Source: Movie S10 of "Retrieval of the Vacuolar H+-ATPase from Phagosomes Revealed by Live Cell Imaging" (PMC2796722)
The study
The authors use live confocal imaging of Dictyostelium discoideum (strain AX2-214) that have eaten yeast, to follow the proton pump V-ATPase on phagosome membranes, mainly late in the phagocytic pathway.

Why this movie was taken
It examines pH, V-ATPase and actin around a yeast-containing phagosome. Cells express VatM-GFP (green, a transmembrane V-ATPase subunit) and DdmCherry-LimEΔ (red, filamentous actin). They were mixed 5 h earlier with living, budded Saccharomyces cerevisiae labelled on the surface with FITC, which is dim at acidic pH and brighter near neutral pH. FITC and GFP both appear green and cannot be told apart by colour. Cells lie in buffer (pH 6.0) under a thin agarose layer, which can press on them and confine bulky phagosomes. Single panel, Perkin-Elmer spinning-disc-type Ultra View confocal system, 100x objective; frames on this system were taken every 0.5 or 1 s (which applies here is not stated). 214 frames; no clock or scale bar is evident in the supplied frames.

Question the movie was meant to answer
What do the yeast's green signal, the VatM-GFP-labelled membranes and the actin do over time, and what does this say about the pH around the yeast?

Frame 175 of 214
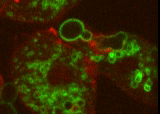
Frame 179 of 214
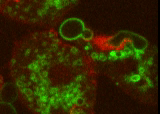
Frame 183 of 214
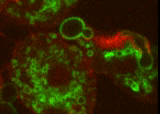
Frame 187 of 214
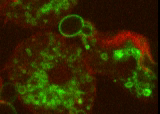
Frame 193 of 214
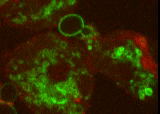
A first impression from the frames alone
Separated pieces of one phagosome membrane both recruit actin but differ in pump fate. Seen: both the internal compartment and the membrane capping the bud carry LimEΔ by 177. The compartment's large VatM-GFP rim is gone by 193 and does not return after actin clears. The bud-side membrane becomes a fuzzy collar (189-195), then a compact VatM-GFP plus LimEΔ clump still present at 214. Inference: a shared membrane property may trigger actin on both, while pump removal or fragmentation succeeds only on the internal piece, perhaps because it is closed or close to vesicles that take up membrane. The surface clump resembles the long-lived exocytic patches known in Dictyostelium.

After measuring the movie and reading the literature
Surface pump patch holds actin after yeast expulsion
In one filmed event, when an amoeba spat out a yeast early, pump-bearing membrane left beside the yeast crumpled into a small patch that also held actin and was still there about 15-20 seconds later when the movie ended, while the other part of the membrane was driven inward by actin and could no longer be followed.

Untested first: no surface label shows that the clump is plasma membrane, the vacuole meets the image edge, and the clump is filmed for only about 15 s. Everything below rests on one event.

An amoeba held back by a trapped, budded yeast opens its phagosome early. The membrane splits into a vacuole that stays inside and a layer that stays on the yeast bud. The first reader proposed that both pieces attract actin but only the inside piece loses its proton pump.

The first half holds in this event. At frames 176-179 the outer rim of the bud carries the actin probe (red 87-92), while the greener free wall of the mother yeast reads 52-57, so this is not green spilling into red. The vacuole is driven by a strong actin tail. From 188 the bud layer loosens into a ragged collar, the bud rim dims from 105 to about 60, and a clump forms beside it. Clump red, 83-103, exceeds that of equally green vesicles, 53-58. Yet red on the bud dips to 66-72 before clump red rises, so these may be two actin episodes.

The second half is not supported. The vacuole's outline is lost by about 192-194, but it has been flattened between actin sheets and pushed to the image edge; a small actin-coated ring with weak green remains for some ten frames. Loss of shape, fragmentation and leaving view cannot be told from loss of pump. In 0 of 2 sister movies did the separated vacuole lose its pump label (S9; S11). Clump green falls 12% from 203 to 214, no faster than the whole cell's 14%. In S9 the authors measured two-thirds of the surface pump leaving in 75 s.

The source paper already gives the main account: pump left in the phagosome membrane passes to the surface and is retrieved, and the vacuole returns to the early endosome stage. It also reports a change of the phagosome membrane before the split. Its figure of this movie stops near frame 177, so collar and clump are not shown.

What remains as new is small: actin in the surface pump patch, in one event. S11, the only other testable movie, gives a late excess in few pixels and none clearly at 150-170. Ordinary cortical actin in a retracting contact explains it as well as a retrieval step would. The nearest other paper opened reports WASH foci and an F-actin peak at normal exocytosis, after the pump has gone. A surface label, clathrin and WASH markers, a wider field and longer filming would decide it.

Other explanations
1. The internal piece has its V-ATPase actively stripped while the surface piece cannot (first reader), about 10%. For: no large rim afterwards and weak green where the actin was. Against: flattening, fragmentation, focus and image edge give the same picture; 0 of 2 sister vacuoles lost VatM.
2. The clump is an intracellular vesicle cluster, or belongs to the left-hand neighbour, about 20%. For: small VatM vesicles lie beneath it from 182 on and both cells touch there. Against: it develops from the collar on the bud, shifts from (94,37) to (100,45) between 200 and 214, and is 30-48 units redder than equally green vesicles.
3. Clump red is bleed-through or colour compression, under 5%. Against: mother-wall and vesicle controls.
4. As the reason for the red: generic cortical actin of a retracting contact, about 45%. For: the S11 retracting stub is also ragged, with R 103-112 vs 72 in its brightest pixels at 198-202 (27-41 pixels). Against: red already lined the bud at 176, though it then dipped.
5. As the reason for the red: a WASH-type exocytic punctum, about 25%. WASH foci stay briefly on the plasma membrane after exocytosis, but those vesicles have already lost V-ATPase. Not testable here.

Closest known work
PMC2796722 (source; opened) is nearest: same two-way split of phagosome membrane, same kind of surface VatM patch and its decay. Left as new: actin within that patch and its compaction, in one event.
PMC5450189 (opened in passages): in normal Dictyostelium exocytosis WASH and Mroh1 foci remain briefly on the plasma membrane, and F-actin and Arp2/3 peak at expulsion; it also summarises F-actin clustering of V-ATPase before removal in vesicles. Differs: the post-lysosomes there have already lost V-ATPase.
PMC7262877 and PMC5900056: search openings only, not opened; related exocytosis studies.
PMC3082193 (number tried from memory for the 2011 WASH paper): not in the open collection, not read.

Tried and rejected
Rejected bleed-through and chroma artefact as the source of clump red. Rejected repeated or spliced frames. Clump decay as a retrieval rate failed: whole-cell green falls in parallel. Scoring the vacuole rim after 190 is undecidable because it meets the image edge inside an actin sheet. Actin in the S11 stub: no clear excess at 150-170 (bright pixels R 71-75 vs 68-74 in the body), a modest one at 180-196 (82-84 vs 73-77) and a larger one only at 198-202 (103-112 vs 72, few pixels), so it does not count as a clear repeat. S8 and S9 carry tubulin in red by movie legend (the Fig. 5 legend contradicts this by naming GFP-tubulin and LimE), so they give no actin test. First script failed on an import.

